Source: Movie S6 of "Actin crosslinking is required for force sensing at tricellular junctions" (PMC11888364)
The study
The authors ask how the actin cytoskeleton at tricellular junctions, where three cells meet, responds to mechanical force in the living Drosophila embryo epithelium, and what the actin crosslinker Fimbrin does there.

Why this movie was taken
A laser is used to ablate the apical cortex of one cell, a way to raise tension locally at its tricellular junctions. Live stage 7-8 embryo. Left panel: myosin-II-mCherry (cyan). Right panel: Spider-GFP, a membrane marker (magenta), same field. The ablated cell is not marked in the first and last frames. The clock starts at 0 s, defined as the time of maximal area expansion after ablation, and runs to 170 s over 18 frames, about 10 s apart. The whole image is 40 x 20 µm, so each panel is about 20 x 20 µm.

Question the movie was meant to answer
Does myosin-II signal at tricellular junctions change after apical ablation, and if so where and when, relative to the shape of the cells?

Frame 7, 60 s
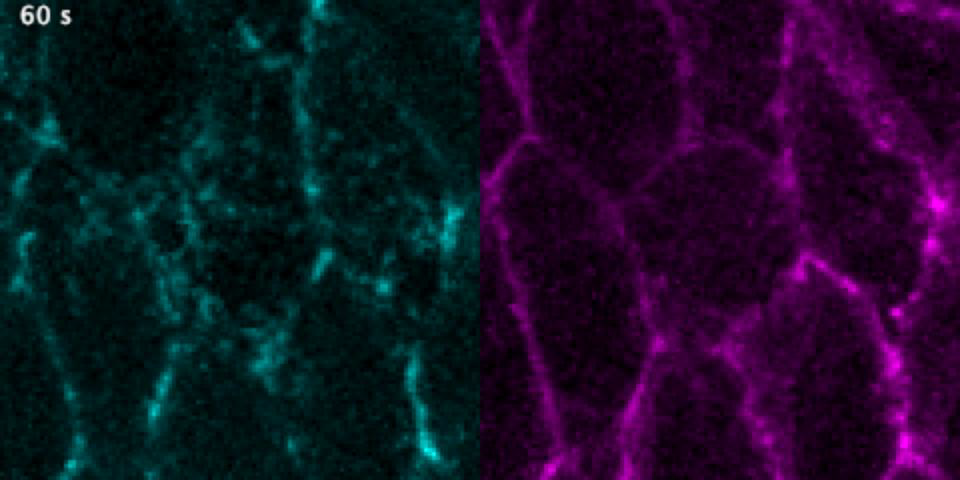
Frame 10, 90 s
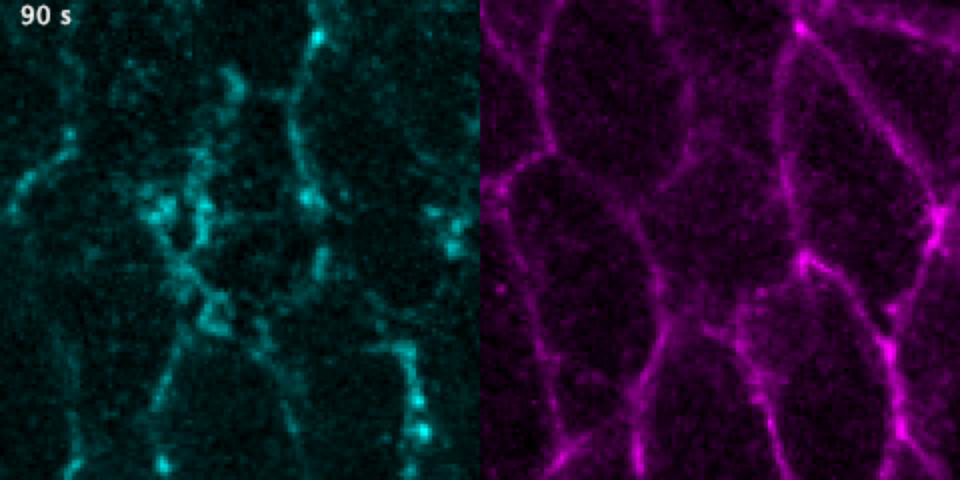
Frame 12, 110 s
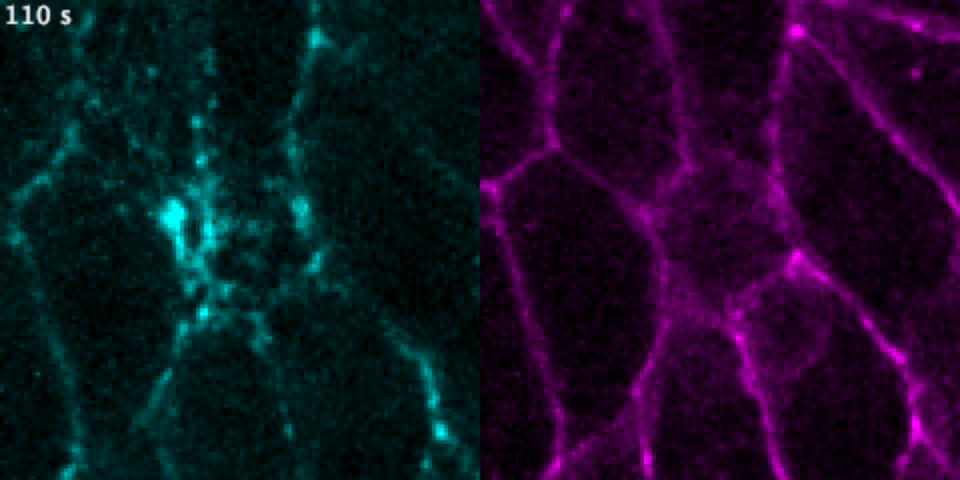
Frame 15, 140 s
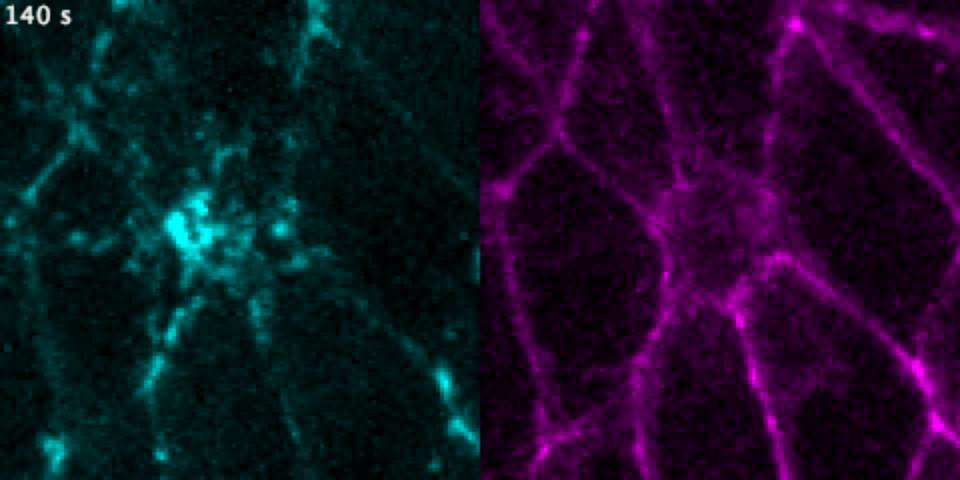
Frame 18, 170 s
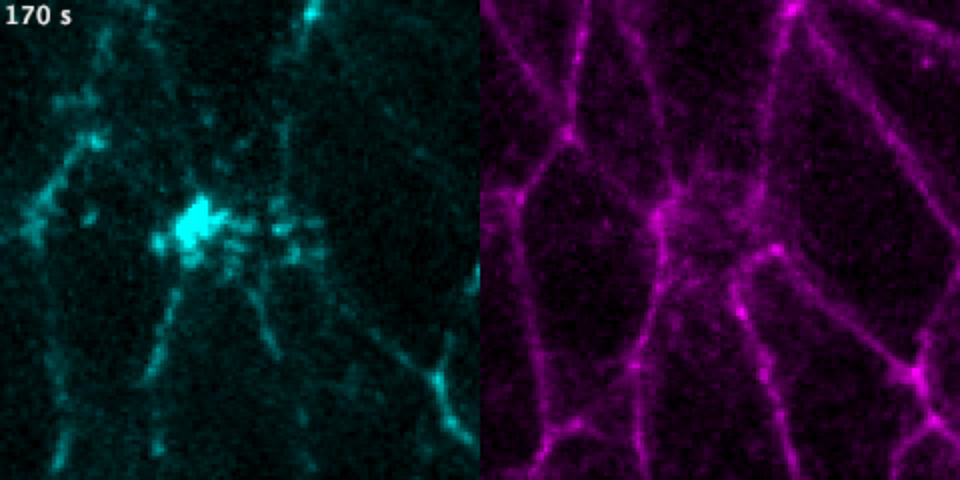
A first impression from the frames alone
A transient, myosin-poor membrane dome appears beside the target during its fastest contraction. Seen: Spider-GFP shows a rounded outline about 3-4 µm across inside the cell below. It is faint at 90-100 s and clearest at 110 s. Its lower edge is still traceable at 120-140 s, and it has almost gone by 150-160 s. At 110 s its interior is hazier than the rest of that cell, rather like the haze over the target apex. No matching myosin-II outline is visible. Known: blebs form when contraction pushes cytoplasm against weakly attached cortex, and they start poor in myosin. Inference: the contracting target, with its freshly rebuilt cortex, may push a bleb over its neighbour, or the neighbour's own squeezed apex may dome upward. The timing with closure at 90-110 s is suggestive, but it is one event. Blebs usually gain myosin as they retract; its absence here argues for a dome crossing the focal plane.

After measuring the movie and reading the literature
Curved membrane edge spreads beside shrinking wounded cell
In one fly embryo, as a laser-wounded cell shrinks, a faint patch of membrane with a curved edge is seen inside one of its six neighbours for about 80 seconds; whether it is a bubble or just sloping membrane flattened into one picture cannot be settled, but nothing shows it to be myosin-poor.

What cannot be tested comes first: this is one event in one wild-type embryo, without depth or membrane ownership. Its cause is unknown.

When the apical cortex of one germband cell is ablated, the cell expands and then closes. In 1 of its 6 neighbours a patch of Spider-GFP membrane with a curved edge is visible. Along a traced curve in frames 9-16 the edge stands 17-30 grey levels above its flanks, against about zero elsewhere. A stricter search in every neighbour first failed, because missed cell borders inflated its threshold. Compared afterwards with two clean neighbours (scores 3-7), the dome cell scores 8-15 in 11 of 11 frames 6-16, clearly only around frames 11-14. The edge is real, but faint.

Three parts of the first description change. The edge is still strong at 150 s and weakens at 160 s, and haze beside the target is present from 0 to 170 s. The patch widens from 3.0 to 4.7 µm, but part of this is the shared border being pulled toward the target. And it is not shown to be myosin-poor: myosin is slightly raised on the edge in 8 of 8 frames, although only 3 of 8 exceed z = 2, with a membrane-relative level overlapping that of one ordinary border. Bleed-through is untested.

The paper's quantified myosin images are ten-slice maximum projections, 0.5 µm apart. If the movie is too, which I infer, tilted membrane within about 5 µm would look like haze. Near-target haze clearly exceeds far haze in 3 of 6 neighbours at frame 12, is slight in one and reversed in two; in the Fimbrin mutant it is clear in only 1 of 5 at frame 9. The uneven count and the single sharp rim speak against a simple slope. I therefore lower sloping or overlapping membrane to about 50%, and give a bleb or bulge 25%, a thin protrusion 10%, an internal structure 5%, and focus, noise or other causes 10%.

No comparable travelling rim appears in the only other testable movie (0 of 1). The source paper does not mention the structure in the passages read, and Figs 2, 3 and 5, which show apical ablation, do not show it recognisably. The nearest work opened is a simulation in which apical contraction pushes lateral faces outward. What is left as new is one curved edge beside one ablated cell. The bleb reading is unsupported rather than excluded; the recorded z-stack would probably settle it.

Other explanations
Bleb or bulge of target or neighbour (about 25%). For: convex bright rim in only 1 of 6 neighbours, spread over 80 s during closure. Against: haze since 0 s, slow (about 1.7 µm in 70 s relative to the border, partly border retreat), no quick inflation and retraction seen at 10 s sampling, claimed lack of myosin not shown. Established knowledge: blebs usually inflate within tens of seconds. Depth and ownership untested.
Thin protrusion of target or neighbour over or under the cell (about 10%). For: advancing edge with haze behind it. Against: no ruffling seen; ownership untested.
Nucleus, vesicle or Rab35-type infolding (about 5%). Against: the patch joins two borders; Rab35 compartments exclude Spider-GFP. For: their mean lifetime, 104-135 s, is similar.
Focus or sample-height change, noise, or another cause (about 10%). For: frame-wide median brightness varies (44 at frame 8, 32 at frame 12), darkening of the far interior sharpens the edge, and the first matched test failed. Against: the edge has a continuous position over frames 11-15 and scores above two clean neighbours.

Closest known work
Nearest: PMC12005724 (opened, passages). Simulations: stronger apical contraction raised pressure and pushed the lateral surface outward into a drop shape. Same: lateral membrane displaced by a contracting apex. Differs: simulation, no ablation, no observed rim. Left as new here: one observed, slowly shifting curved membrane edge in one neighbour of an ablated cell, mechanism unknown.
PMC5589913 (opened, passages): Rab35 infoldings, 1-2 min, at contracting borders; they exclude Spider-GFP.
PMC3753550 (opened, passages): apical flattening by tubular endocytosis in cellularization; no such dome in the passages read.
PMC6037471 (opened): no match for bleb, dome or tilt.
Other hits were seen only as titles and openings; an absence there is not proof of absence in print.

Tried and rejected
Matched rim search in all neighbours: pooled threshold unusable because missed borders inflated it (S6 threshold 27, null maximum 34) and it did not find the visible case; reported as failed, with two clean neighbours used as a post hoc comparison. In that search the top-middle neighbour reached 12 (frame 11) and the bottom-middle 10 (frames 14, 16), overlapping weaker dome frames; the right neighbour's 16-26 in frames 6-11 follow missed borders. A single-line myosin scan was scattered, replaced by rim averaging. Radial ridge scans in S6/S7 were contaminated by borders. Watershed is unreliable for several non-dome neighbours and for S7 after frame 9, so late S7 haze values are not used.

